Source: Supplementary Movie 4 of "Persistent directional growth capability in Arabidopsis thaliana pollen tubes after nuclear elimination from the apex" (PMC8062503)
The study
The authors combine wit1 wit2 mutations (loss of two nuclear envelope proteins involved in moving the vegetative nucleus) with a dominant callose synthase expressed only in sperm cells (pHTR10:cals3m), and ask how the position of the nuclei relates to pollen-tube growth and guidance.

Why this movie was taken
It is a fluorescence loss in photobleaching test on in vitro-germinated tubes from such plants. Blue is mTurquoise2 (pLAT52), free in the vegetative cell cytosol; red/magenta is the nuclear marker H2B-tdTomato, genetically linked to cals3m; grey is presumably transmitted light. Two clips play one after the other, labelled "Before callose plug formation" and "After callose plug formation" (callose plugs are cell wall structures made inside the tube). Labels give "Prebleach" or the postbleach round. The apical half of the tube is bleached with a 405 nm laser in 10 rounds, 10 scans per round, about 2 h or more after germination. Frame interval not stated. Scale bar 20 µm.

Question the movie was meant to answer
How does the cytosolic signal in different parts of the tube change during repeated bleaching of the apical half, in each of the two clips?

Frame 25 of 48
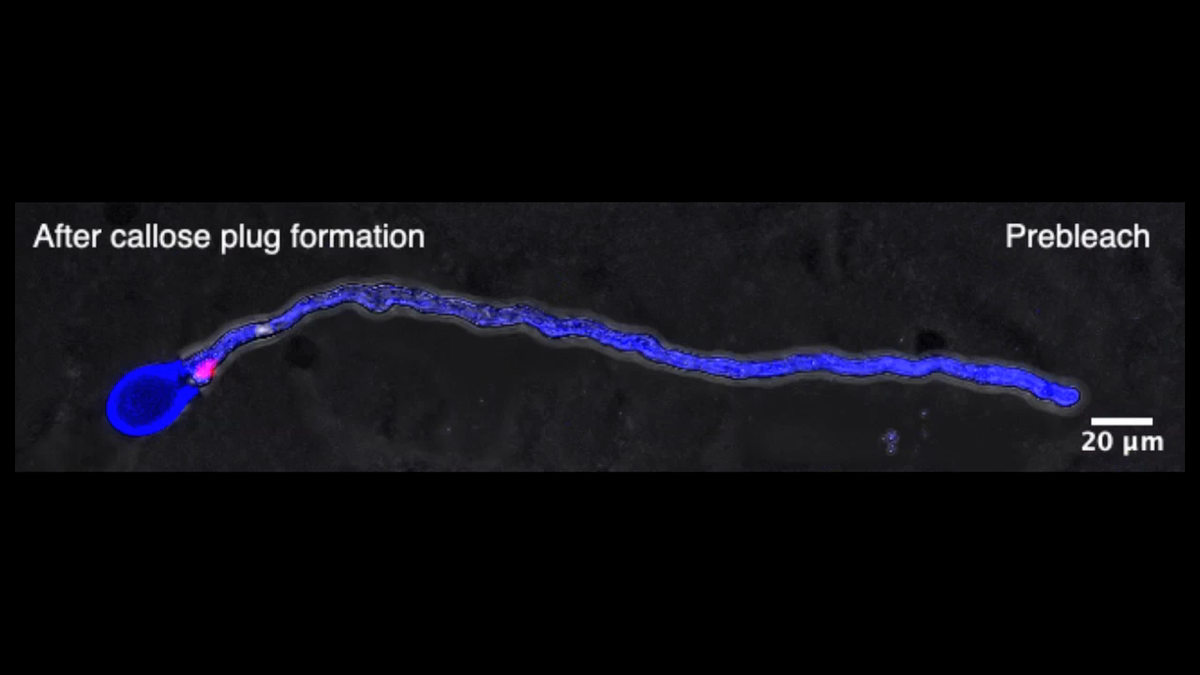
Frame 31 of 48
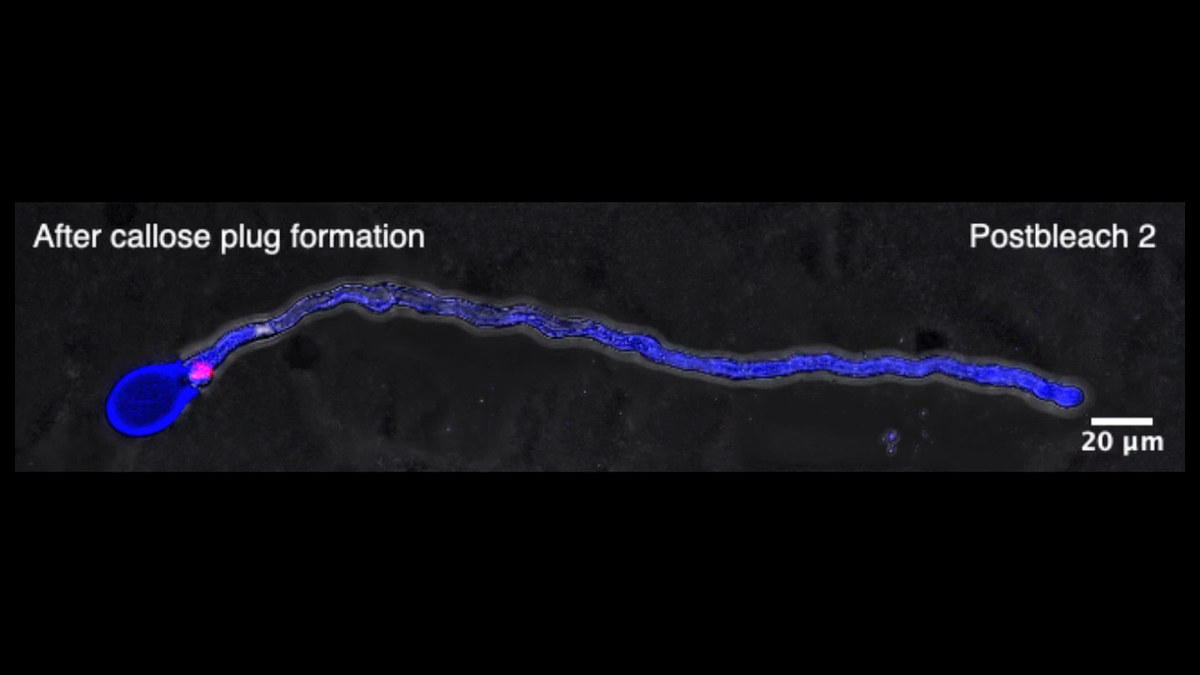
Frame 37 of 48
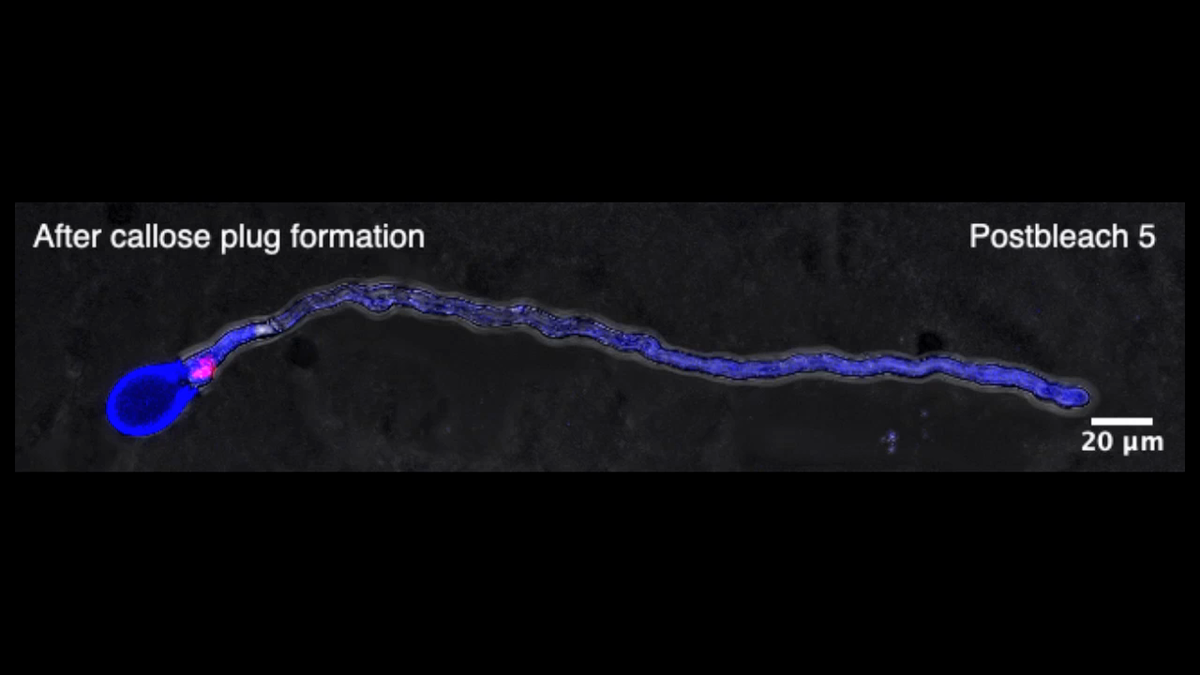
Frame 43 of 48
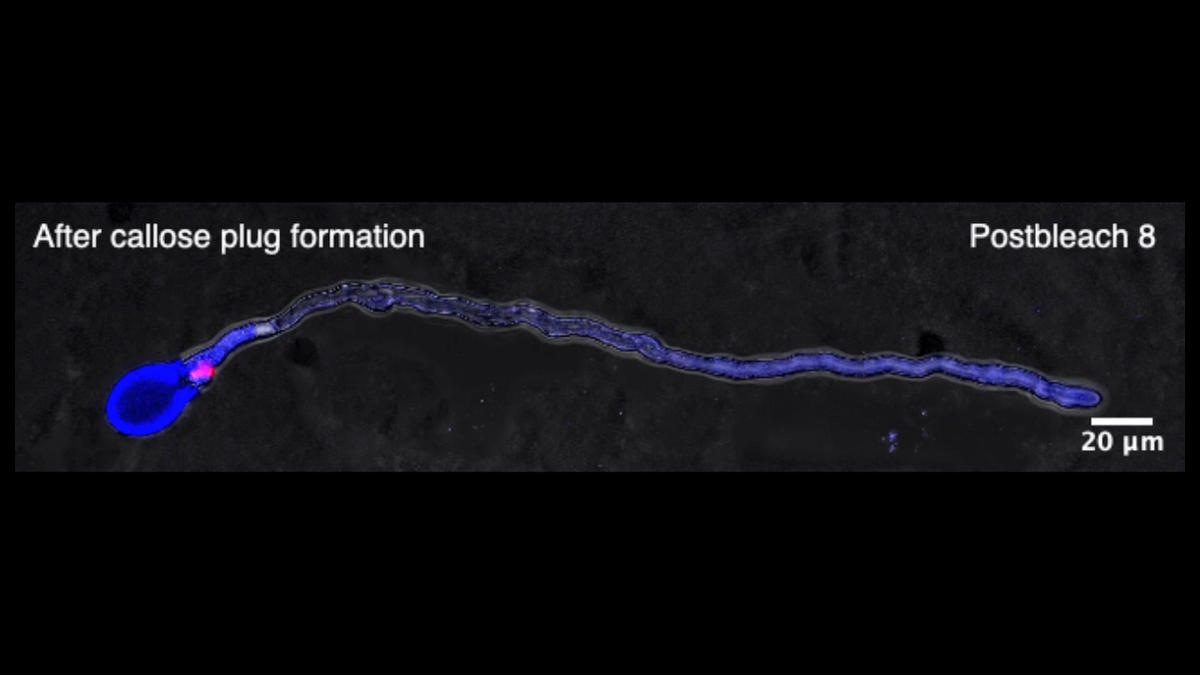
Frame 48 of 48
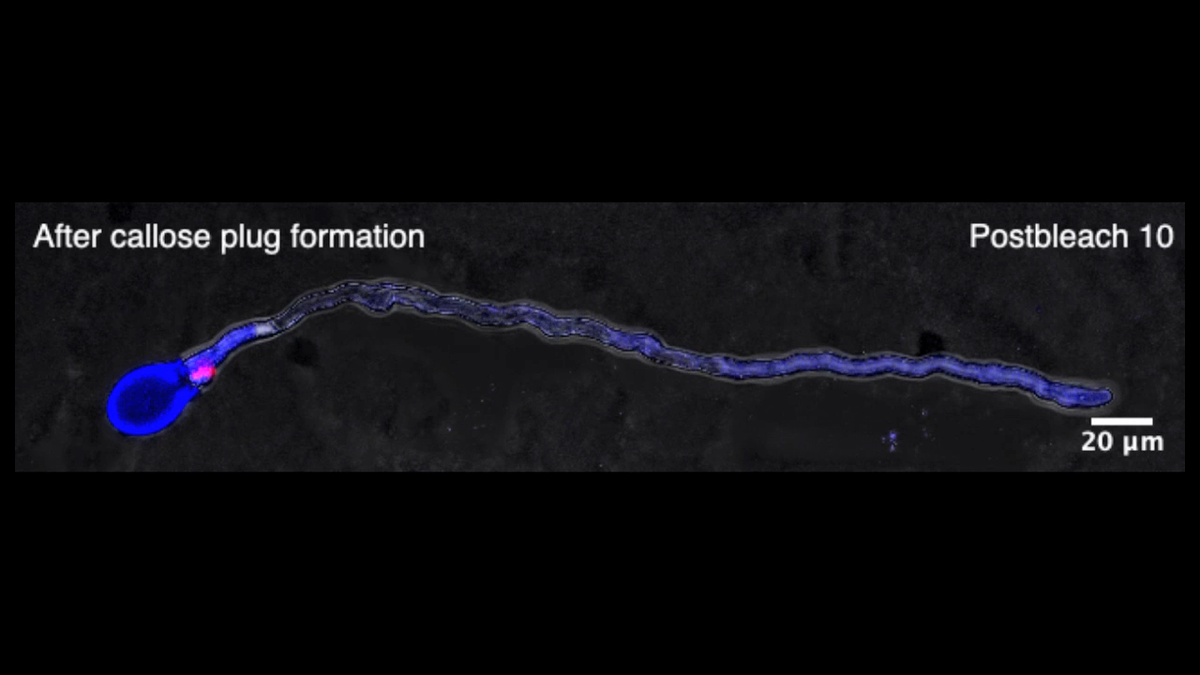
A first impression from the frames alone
The tip keeps growing, and speeds up per frame, with no visible nuclei in its cytosolic compartment. Frames: the tip advances about 10 µm while the grain, shank and pale spot hold still. Advance is about 1-2 µm up to frame 31, about 2 µm to frame 37, about 4 µm to frame 43 and 3-4 µm in the last five frames. H2B-tdTomato stays grainward of the pale spot, and mTurquoise2 behind that spot is spared while the whole tipward tube drains. Known: pollen tubes carry stored transcripts and need turgor and secretion at the tip. Inference: a compartment physically cut off from the nuclei sustains growth, and even accelerates under repeated 405 nm exposure, probably on preloaded RNAs and proteins. The acceleration is the less expected part. It could be recovery from handling, a laser response, or vacuoles pushing cytoplasm forward.

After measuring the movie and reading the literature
Plugged-off pollen tube tip picks up speed
In one pollen tube, the tip cut off from its nuclei by a callose plug grew about 10 µm during the laser test and went from nearly stalled to an ordinary growth speed; recovery from handling is the likeliest cause but was not tested.

The key control is missing: no equally handled plugged tube without the laser is shown, so the cause of the speeding up is untested. What follows concerns one plugged tube.

Pollen tubes normally carry their nuclei close behind the tip. In this mutant the nuclei can stay near the grain and be sealed off by a callose plug. The reader saw the tip of such a tube keep growing, and speed up, during repeated bleaching.

That is really there, in 1 of 1 plugged tube. The tip advances 10.4 µm by two independent edges, while grain, background and shank shift by less than 1 px, or 0.3 µm. No red nuclear signal lies beyond the plug. Uneven timing does not explain it. Fig. 6a gives 15 s for every step without a bleach, and on those equal steps alone growth rises from 0.65-0.93 to 2.3-2.6 µm/min. The trend holds over three edge settings (rho 0.75-0.93), while the same measurement on the unplugged, bleached tube finds no trend and under 1 µm of movement.

The meaning is more ordinary. The tube had just been transferred and squashed. It was slow before the first laser pulse, with a wide blunt tip that narrows as it speeds up. Its final speed does not exceed that of four tubes with nuclei near the tip in Movies 1 and 2, though those were prepared differently and Movie 1 was read by eye. Recovery from handling is my best guess, about 60%. Several facts count against certainty. Most of the rise follows the start of bleaching. Bleach steps advance more, though their length is ambiguous. The other handled tube does not recover. One of the two edges is still climbing at the end. A spontaneous change of growth regime (such regimes are known) or a laser effect remains possible.

Growth without nuclei at the tip is the source paper's own conclusion, supported there by tube length, plug timing, persisting proteins and guidance into ovules. Stored transcripts and proteins are the authors' suggestion, repeated in their follow-up with a second mutant. Nothing in this movie tests that mechanism. Fig. 6 shows this tube but plots only fluorescence, and a keyword search found no tip speed for this assay.

What is left as new is small: one sealed-off tip sped up from a near-stall within minutes. It needs more plugged and nucleus-bearing tubes, handled alike, with and without laser.

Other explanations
(a) Spontaneous change of growth regime or slow oscillation, about 20%. For: in vitro Arabidopsis tubes show steady, arrested and oscillating regimes (PMC5853864). Against: the oscillating series there has a ~49 s period, not a rise over minutes. Cannot be excluded.

(b) 405 nm exposure stimulates growth, about 12%. For: most of the rise follows the first bleach, and bleach steps advance more. Against: 0 of 1 other bleached tube responds, though it may be stalled or damaged; bleach-step length is ambiguous. No unbleached control.

(c) Vacuoles or sealed-in turgor push cytoplasm forward, about 7%. For: the cytoplasm becomes patchy around x 640-720 px late in the clip. Against: nothing measured; no vacuole or pressure marker.

(d) Artefact of interval, drift, focus or threshold, about 1%. Against: equal steps, two edges, three settings, drift near 1 px.

(e) Hidden nucleus tipward or leaky plug: unlikely for this tube. No red signal there; basal signal stays flat while the middle falls in Fig. 6e. No DNA stain was used in this assay.

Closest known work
Nearest: PMC8062503 (source, opened): same tube, same claim of growth without apical nuclei, same stored-product explanation. Left as new: only the within-clip speeding up of one tube.

PMC9729840 (opened in part): same group; bnb1 bnb2 wit1 wit2 tubes, physiologically anuclear, reach normal length at 3 h; discusses stored mRNA and germination despite transcription inhibitors. No speed time course in the parts read.

PMC5853864 (opened at passages): steady, arrested and oscillating growth regimes in vitro. Not anuclear; no squash recovery in the passages read.

Not opened, abstract opening only: PMC5371762 (perturbed lily tubes); PMC7529407 (vegetative nucleus position, calcium and ROS).

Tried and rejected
Drift or sliding: too small. Fading or threshold artefact: two edges and three settings agree. Uneven intervals: acceleration holds on equal 15 s steps. Steepest-slope halo edge jumped, replaced by a fixed level. First tip crop missed the tip, redone. Bleach-against-rest comparison: undecidable. Movie 1 frame-difference measure tracked texture, not the tip, and was dropped; speeds there are only by eye. Movie 2 edges after the tip leaves the field ignored; its bar was read off the sheet because automatic bar detection failed. Movie 3 shows no plugged tip usable for this. Searches for light-stimulated growth found no match in the results shown.

